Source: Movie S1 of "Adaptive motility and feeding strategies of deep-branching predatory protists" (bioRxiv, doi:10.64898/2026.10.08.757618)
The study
The authors film free-living, bacteria-eating flagellates called excavates, grown in batch culture with their bacterial prey, and measure how the cells move, feed and spread over surfaces.

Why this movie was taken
It is part of the basic description of the behaviours of the marine species Jakoba libera. It shows a single feeding cell attached to a surface; the paper describes the attachment as being to a bacterial biofilm. Typical excavates have two flagella, anterior and posterior, and a ventral feeding groove. No treatment is stated; high-speed imaging used 1-week-old samples. Single-panel, label-free bright-field, so grey levels are not a specific marker. Recorded at 500 fps; the methods give a 63× water objective, with further 1.6× magnification (101×) for some movies. The printed clock is in ms and reads 5996 ms in the last frame. Many file frames are repeats. Scale bar 5 µm.

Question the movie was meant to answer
How do the body and flagella of a feeding cell at a surface move, if at all, over several seconds?

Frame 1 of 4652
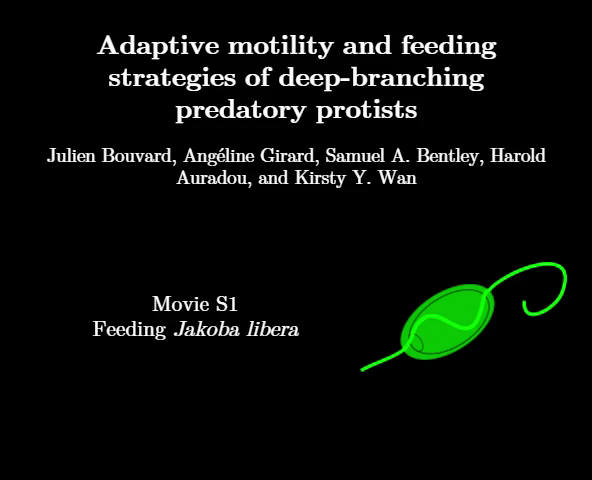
*Jakoba libera* is a marine excavate, a small single-celled predator of bacteria built around a ventral feeding groove and two flagella. In typical excavates, dynein-driven bending waves travel along the posterior flagellum as it beats within the groove. The beat draws water and bacteria in, and prey are engulfed by phagocytosis, generally toward the rear of the groove. The anterior flagellum projects ahead of the cell, and its role in feeding varies among species. At this scale viscosity dominates, so a free cell's beating flagella push the body along; when the cell is tethered, much of that effort can instead pump water past it. Attachment to a bacterial biofilm probably also keeps the cell close to prey.

The experiment asks how the body and each flagellum of one attached cell move over about six seconds. Recording at 500 fps should resolve individual beats, separating active beating from passive rocking of the body on its attachment.

The living cell has not appeared yet. This title card only diagrams the expected layout, with one flagellum curling forward and the other undulating along the groove and trailing behind, so attachment, beating and prey capture all remain to be seen.

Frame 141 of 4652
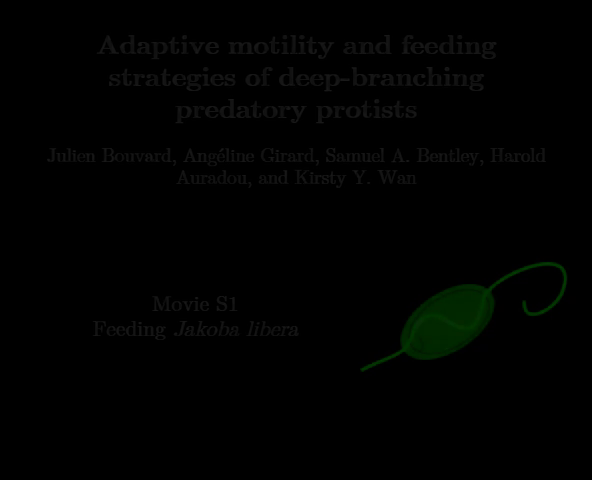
The living *Jakoba libera* cell has still not been shown, so this interval gives no evidence about its attachment, beating or feeding. The diagrammed cell keeps exactly the same flagellar shape while the title card fades out, and that dimming is an edit with no biological meaning.

Once the recording starts, the body and the two flagella need to be judged separately. If the attachment holds, the body should stay in place, or at most rock, while any flagellum that is driving flow keeps changing shape. A flagellum that holds one curve over many frames would instead suggest it is quiescent or stuck to the surface, and so contributing little to the feeding current. Bacteria carried toward the groove would be the most direct sign that beating is delivering prey.

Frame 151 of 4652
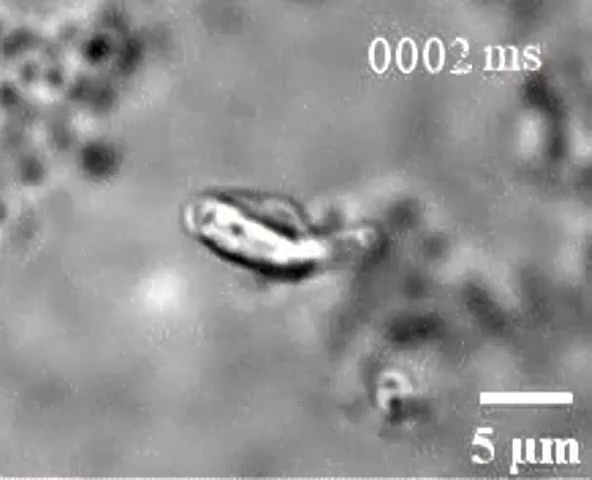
The living *Jakoba libera* cell now appears, apparently beside a biofilm. Its elongated body, roughly 8 µm long, lies with one end close to a patch of blurred, bacteria-sized bodies, and a thin process continues from that end toward them. The process is probably a flagellum, but whether it, the body or both hold the cell to the surface can't be told yet.

Along one flank, a fine curved outline arches away from the dense body and rejoins it near the same end. This could be the rim of the feeding groove seen from the side, or the posterior flagellum bowed out during a beat. A groove rim should keep its shape, whereas a beating flagellum should change its curve within milliseconds. Small dark spots at the opposite end may be food vacuoles or other granules.

At 2 ms on the clock, this single view gives the cell's starting posture; beating, feeding flow and prey capture are not yet shown.

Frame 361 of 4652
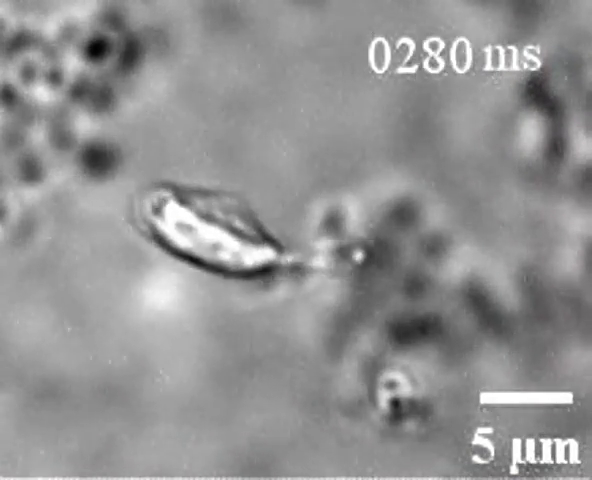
The *Jakoba libera* cell begins quiescent, with its posterior flagellum probably still beating, and then abruptly becomes mobile. For the first 236 ms the body shifts by no more than about 0.3 µm and the process at the biofilm changes only slightly. Yet the fine pattern inside the arched outline changes from view to view and partly recurs, about 35 times a second. That fits a posterior flagellum beating in its groove, although views about 11 ms apart could disguise a faster beat. Such a cell could pump water along the groove while holding still.

From about 240 to 280 ms the body shifts 2.5–3 µm away from the biofilm, averaging roughly 60 µm/s. Neighbouring bacteria stay put, so the cell itself moves. The process spans a longer gap and its far end stays near the biofilm, suggesting a tether, probably a flagellum. A folded tether may have straightened, or that flagellum may have begun to beat; this single shift does not separate them.

The arched outline keeps its shape, favouring a groove rim. No prey capture is visible.

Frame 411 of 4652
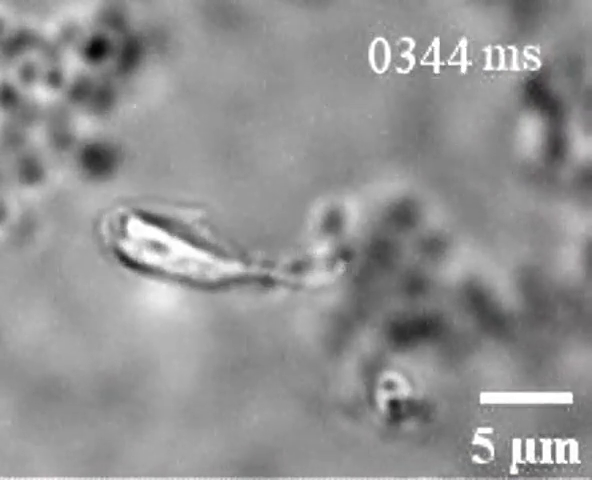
The *Jakoba libera* cell begins to rock, and its first swing takes roughly 55–60 ms. The body edges away from the biofilm by 300 ms as its long axis steepens, returns by about 322 ms, then shifts out again by 344 ms at roughly 100 µm/s and lies flatter. These excursions are only 1–2 µm, and nearby bacteria stay still.

The process at the biofilm-facing end runs through one cycle of shapes with the body: extended at 280–290 ms, hooked at 300–312 ms, looped by 322–332 ms, then drawn out again. This looks like active flagellar bending, probably driven by dynein, rather than a slack tether pulled passively. The previously quiet process started bending as the body began to move, so it is the likeliest driver. If its far part is held, folding would shorten the link and pull the cell in, and straightening would push it out.

The flank outline narrows, then no longer appears to rejoin the body by 344 ms, so the cell may be rolling and turning its groove to a new angle. No bacterium is seen being captured.

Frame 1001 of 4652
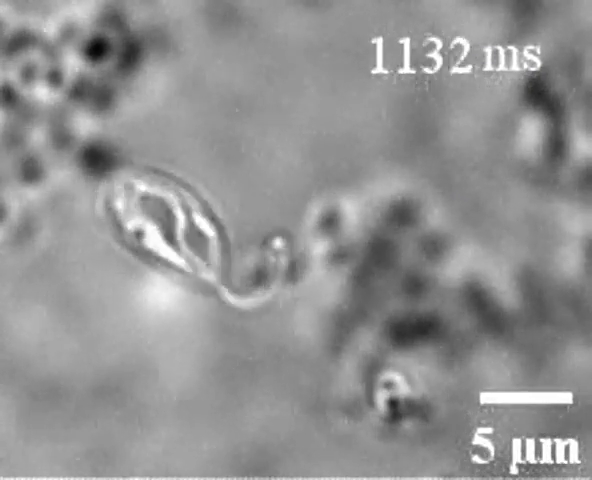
The *Jakoba libera* cell settles into a steady rocking rhythm, about 18 swings a second, in step with its outer flagellum. From 354 to 1122 ms the rear of the body moves out and back some fourteen times, once every 55 ms or so, by about 2.8 µm at a typical 110 µm/s. In each swing the outer flagellum passes from extended to hooked to looped and back. It resembles the curled anterior flagellum on the title card, so the biofilm-facing end is probably anterior. Its beat probably drives the body, which counter-rotates, steeper in one half of the swing and flatter in the other.

The cell also rolls to present its ventral groove. The body broadens into an oval by 482 ms, and a strand inside it is sharply kinked at first, then carries S-shaped waves at 866 and 1132 ms. This is probably the beating posterior flagellum, which would push water along the groove, and the enclosing outline is then the groove rim.

Over many swings the long axis slowly steepens while the cell stays beside the patch. No prey capture is visible.

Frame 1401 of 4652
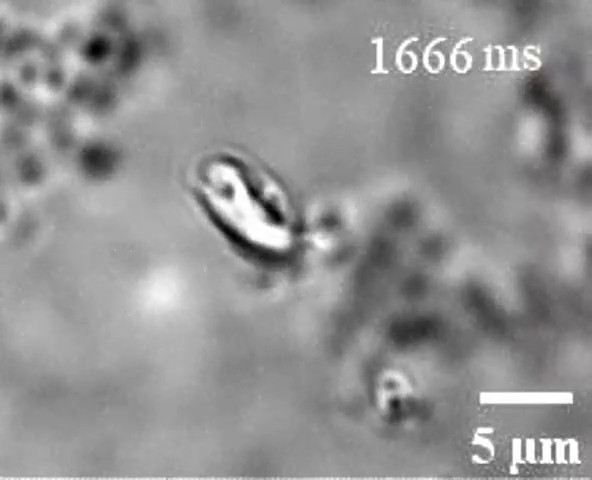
The *Jakoba libera* cell winds down its rocking, draws up to the bacterial patch, pauses there, then makes one rapid swing out and back. The rhythm lasts until about 1240 ms. The body then moves roughly 5 µm toward the patch by 1570 ms, interrupted by one small outward swing near 1380 ms, while neighbouring bacteria stay put.

The anterior flagellum bows widely at 1218 ms, then gathers into compact loops beside the patch. Folding of a held flagellum could draw the body in, although tilting would also shorten it in view. Between about 1430 and 1570 ms the body nearly stops and the flagellum changes little, but fine bright contrast in the groove still changes from view to view, so the posterior flagellum probably keeps beating during the pause.

Motion then restarts. By about 1624 ms the rear swings some 3.4 µm outward as the anterior flagellum straightens and hooks, and by 1666 ms the cell is nearly back. The dark spot near the rear persists and could be a food vacuole, but no capture is visible.

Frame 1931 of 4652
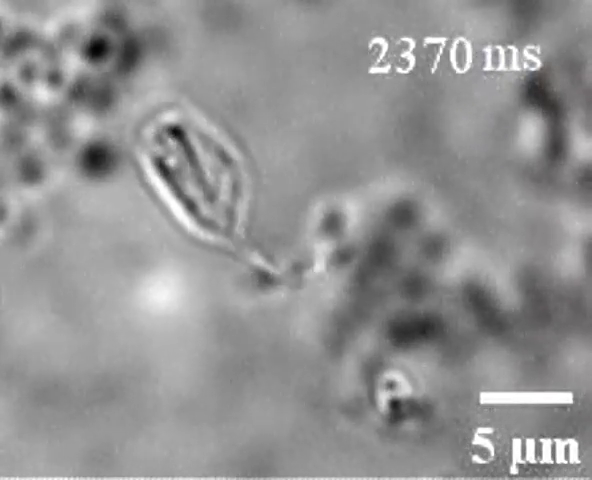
The *Jakoba libera* cell moves repeatedly out from the bacterial patch and back, then resumes steady rocking. It swings out by about 1708 ms, returns, and is nearly still against the patch from roughly 1770 to 1816 ms. It next moves about 3 µm outward by 1912 ms, continues with uneven swings, comes right back to the patch near 2080 ms, and is out again by 2124 ms. From then to 2370 ms it swings every 54–74 ms, so the retreat is a change between holding in close and rocking farther out, rather than a smooth drift.

The anterior flagellum is compact beside the patch when the cell is close and extends as the body moves out, so its bending probably moves the body. At 2018–2136 ms it seems to double back at its bright end. That point may therefore be a moving bend seen end-on rather than the tip, which leaves room for an anchor farther along.

The cell also rolls, reopening its groove from slit to broad oval. The strand inside changes shape and is angular at 2370 ms, consistent with continued posterior beating. No prey capture is visible.

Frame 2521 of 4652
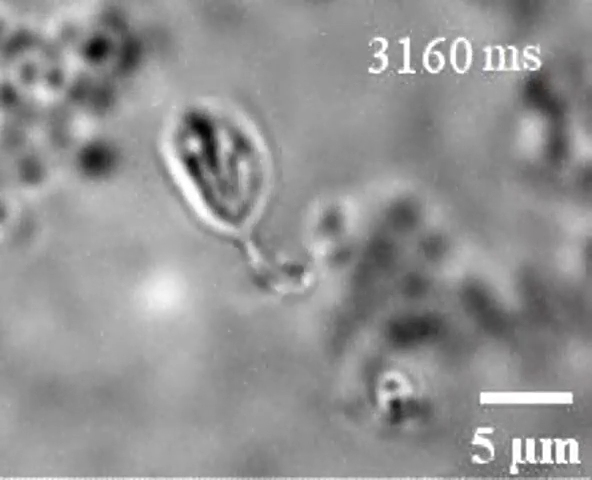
The *Jakoba libera* cell rocks steadily about its anterior end, roughly 16 swings a second, slower than the 18 of the first long bout. The rear of the body moves about 1.6 µm per swing, and the body alternates between an upright and a leaning pose while the denser flank appears on opposite sides, so it rolls as it swings. Apparent length also changes, as expected if it pitches out of the focal plane. The rhythm is interrupted near 2700 ms, when the flagellum gathers and the body edges about 1.5 µm inward, then resumes by about 2800 ms.

The anterior flagellum leaves sideways in the upright pose and nearly in line with the body in the leaning one. Its bright end swings at the same rate as the body, which supports the anterior beat as the driver. The body stays within reach of the patch throughout, so the flagellum may be held somewhere farther along and act as a flexible hinge, but no fixed point is identified.

The strand in the groove differs from view to view, sinuous at 3032 ms, so the posterior flagellum is probably still beating. No bacterium is seen captured.

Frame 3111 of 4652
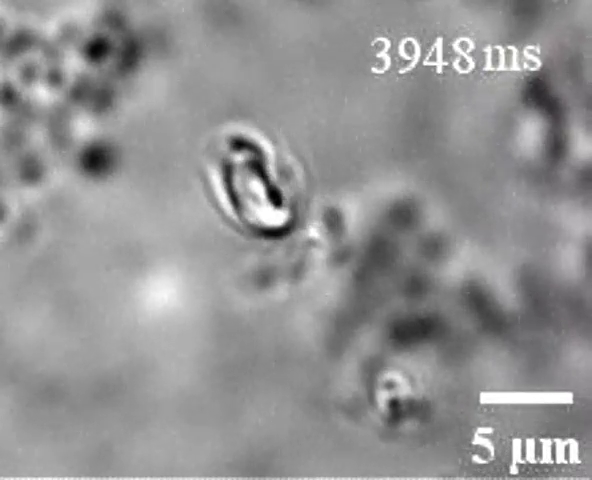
The *Jakoba libera* cell keeps rocking at about 16 swings a second until roughly 3640 ms, then draws in to the bacterial patch and pauses. After one wide swing, with the body tilted the opposite way near 3660 ms, its anterior flagellum gathers beside the body and the cell moves about 3 µm closer by 3750 ms. Folding that draws the body toward a hold fits this approach.

From about 3756 to 3832 ms the body barely travels and looks shorter, probably from pitching, while the anterior flagellum remains a short folded process at the patch edge. The pattern in the groove still changes between views, so the posterior flagellum probably goes on beating through the pause. A single outward stroke follows: the flagellum extends and the body swings out by 3896 ms, with two strands converging on the flagellum's bright end, before the cell is close in again at 3948 ms.

The small bodies beside the outer flagellum stay put after it leaves, so they are probably surface bacteria rather than its anchor. The body rolls as it swings, turning its groove edge-on and then toward the viewer. No prey capture is visible.

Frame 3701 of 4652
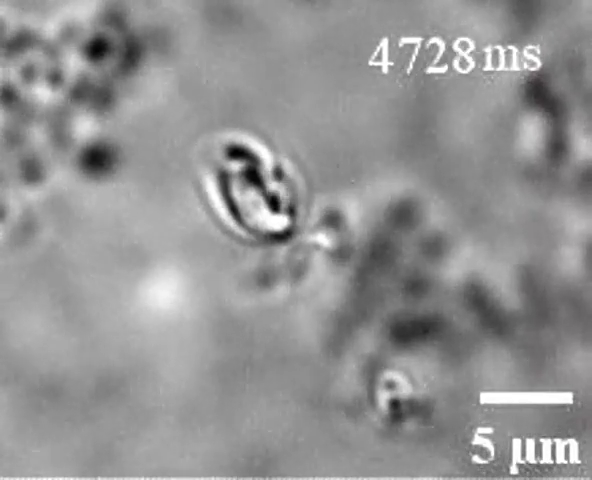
The *Jakoba libera* cell alternates rocking bouts with draws toward the bacterial patch, on what is probably a tether. It swings out by 3992 ms and is back in by about 4060 ms. It then rocks farther out from 4140 to 4364 ms, about every 75 ms, slower than before. After one wide tilt near 4400 ms it draws in and nearly stops close to the patch around 4540–4560 ms. Outward strokes at about 4600 and 4684 ms follow before it settles again. Repeated return to the same place suits a cell held on a flexible link better than one swimming freely.

The anterior flagellum spans a gap in the long views and gathers to a bright point in the short ones. Because the short body view recurs, reversible pitching is more likely than contraction, and pitching would also foreshorten the flagellum. At 4344 and 4600 ms two strands converge toward the bright end, supporting a doubled-back flagellum, although a second flagellum remains possible.

Inside the groove, fine contrast changes between views, including a ring-like spot seen at 4546 ms but not in the views about 11 ms either side, as a passing bend of the posterior flagellum would give. No capture is visible.

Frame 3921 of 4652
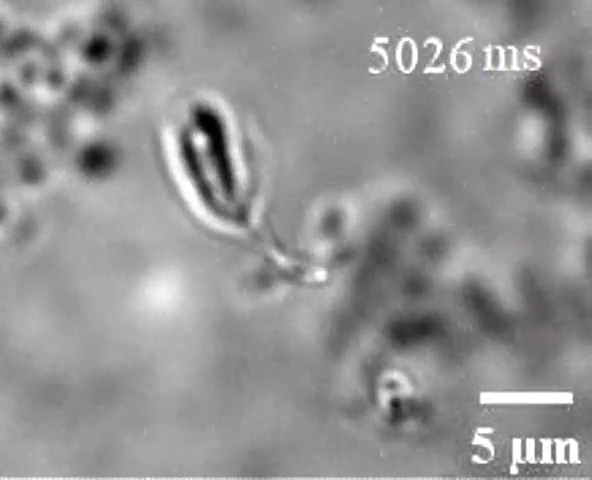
The *Jakoba libera* cell holds still against the bacterial patch, then restarts its rocking as its anterior flagellum extends. From 4728 to about 4844 ms the body hardly travels and stays foreshortened, and the folded anterior flagellum changes only slowly. The pattern in the groove nevertheless changes from view to view, so the posterior flagellum is probably beating while the anterior one rests.

The anterior flagellum then straightens and the body swings out by about 4898 ms. By 4930 ms the flagellum has gathered to a bright point and the body is shorter and more upright. The body moves about 1.5 µm out again by 4972 ms and reaches a third outward position at 5026 ms, so these are successive strokes 54–74 ms apart. The sequence, anterior flagellum first idle with an idle body and then active with a rocking body, suggests that the anterior beat drives the rocking.

By 4972 ms the cell has rolled back to something like its opening pose, and the arched flank outline returns, which favours a groove rim seen side-on. No prey capture is visible.

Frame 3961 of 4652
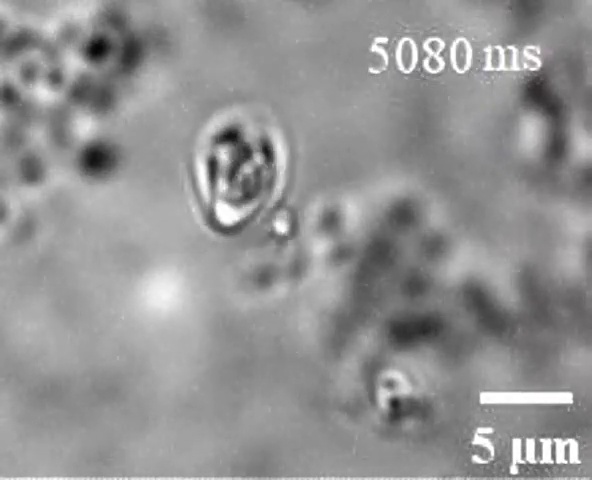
The *Jakoba libera* cell rolls its groove into view within about 20 ms while its anterior flagellum folds back toward the body. At 5036 ms the arched flank outline widens continuously with the roll, and by 5048 ms it forms one side of a broad oval. This is strong support for a groove rim rather than a bowed flagellum.

Over the same 22 ms the bright end of the flagellum sweeps about 3 µm (roughly 140 µm/s), while the body hardly travels. The flagellum is therefore moving toward the cell, which weakens my view that its folding hauls the body toward a hold. At 5048 ms two strands again converge on the bright end, so it is probably a moving bend, and an anchor farther along remains possible.

The body then shortens in view to about 6.5 µm, probably by pitching. The fine pattern in the groove changes every 10 ms or so, consistent with rapid posterior beating, though roll contributes. No prey capture is visible.

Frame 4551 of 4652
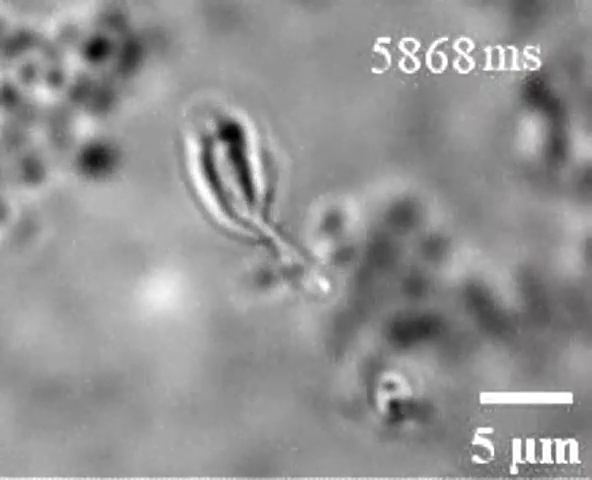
The *Jakoba libera* cell draws up to the bacterial patch and enters its longest pause since the opening one, with the posterior flagellum still beating. It rocks outward at 5112 and 5186 ms, moves in and is briefly still around 5272–5314 ms, makes one outward stroke near 5356 ms, then rests from about 5400 to 5740 ms. During that rest the body drifts by only about 1 µm, and the anterior flagellum stays folded at the patch edge, changing shape only slowly.

A small ring-like spot at the groove margin appears and vanishes in a regular rhythm, returning every 31 ms or so from 5442 to 5720 ms. A captured bacterium would not blink like this, so it is probably a bend of the posterior flagellum passing through a point where it is seen end-on. That implies about 32 beats a second, or about 62 if a faster beat is being sampled at these 11 ms intervals. Steady beating without rocking would move water along the groove while the mouth region stays near the patch.

Rocking resumes after 5740 ms, and by 5868 ms the anterior flagellum has opened to about 4.5 µm with two strands running toward its bright end. No uptake of prey is visible.

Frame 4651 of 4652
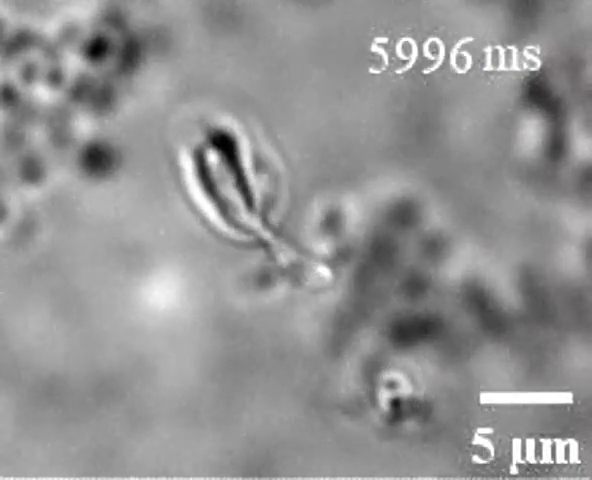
The *Jakoba libera* cell is back in its rocking cycle, in step with its anterior flagellum and with no net excursion. The flagellum reaches outward at 5868 ms, sweeps its bright end about 2 µm sideways by 5890 ms, gathers close to the body by 5912 ms, and is extended again at 5932 ms. The same poses recur in the same order by 5996 ms, while the body rolls its groove open and shut. The pattern thus repeats every 64 ms or so, about 16 cycles per second, and the intermediate poses follow one another smoothly in views about 11 ms apart, so this is not a faster beat in disguise.

Dynein-driven bending of the anterior flagellum probably makes the body counter-rotate. The posterior flagellum beat without rocking the body during the preceding rest, so its beat alone seems insufficient to cause the swing. The strand in the groove keeps changing here too, so both flagella are probably active.

The cell ends still beside the patch, which fits tethering, but neither the anchor point nor any prey capture was seen.

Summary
*Jakoba libera* lives by drawing bacteria into a ventral groove. In typical excavates a vaned posterior flagellum beats in that groove, and prey is harvested from the flow through it [PMC12423646]. This cell stayed beside one bacterial patch for six seconds and alternated between rocking and rest. It was still for the first 236 ms, then rocked for about a second at roughly 18 swings per second, moving its rear some 2.8 µm each time. Later bouts were slower and smaller, about 16 swings per second and 1.6 µm from 2740 to 3640 ms, then nearer 13 per second around 4140–4364 ms. Between bouts it drew in to the patch and rested, for example at about 1430–1570, 3756–3832, 4674–4844 and 5400–5740 ms. The anterior flagellum folded and extended in step with each swing and stayed folded during rests. Fine contrast in the groove kept changing even at rest, so the posterior flagellum probably beat throughout. Neither the anchor nor any prey capture was seen.

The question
The movie largely answers it. The body rocks, rolls and pitches by a few micrometres in bouts, separated by rests that add up to about a second, while neighbouring bacteria stay still. The anterior flagellum beats once per body swing: its bright end and the body share the same 16 per second rhythm between 2740 and 3640 ms. The posterior flagellum beats faster, about 32 times per second during the long rest at 5400–5740 ms and near 35 in the opening rest. Views about 11 ms apart leave a faster beat, near 60 per second, possible. The body is still when only the posterior flagellum is beating, so the anterior flagellum probably drives the rocking. Tethering fits the repeated returns, but which structure holds the cell remains unresolved.

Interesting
1. The two flagella seem to be controlled separately: the anterior one switches on and off while the posterior one keeps going. Rest could be the main feeding state and rocking a way of stirring or sampling nearby water. I am fairly sure of the on-off pattern, unsure of its purpose. Tracer beads in both states, with every 500 fps frame analysed, would compare the flows and settle the posterior frequency.

2. The rests all occur with the body drawn in close to the patch. Folding of a held anterior flagellum may both bring the cell in and stop the rocking, or contact with the patch may halt the beat. I am moderately sure of the association in this one cell. Scoring position at each stop and start in many cells would test it.

3. The anterior flagellum may double back, with its bright end a travelling bend and its anchor farther along. Confidence is low, since a second flagellum could explain the paired strands. Fast three-dimensional imaging with a membrane dye, or gently detaching the cell, could locate the hold.

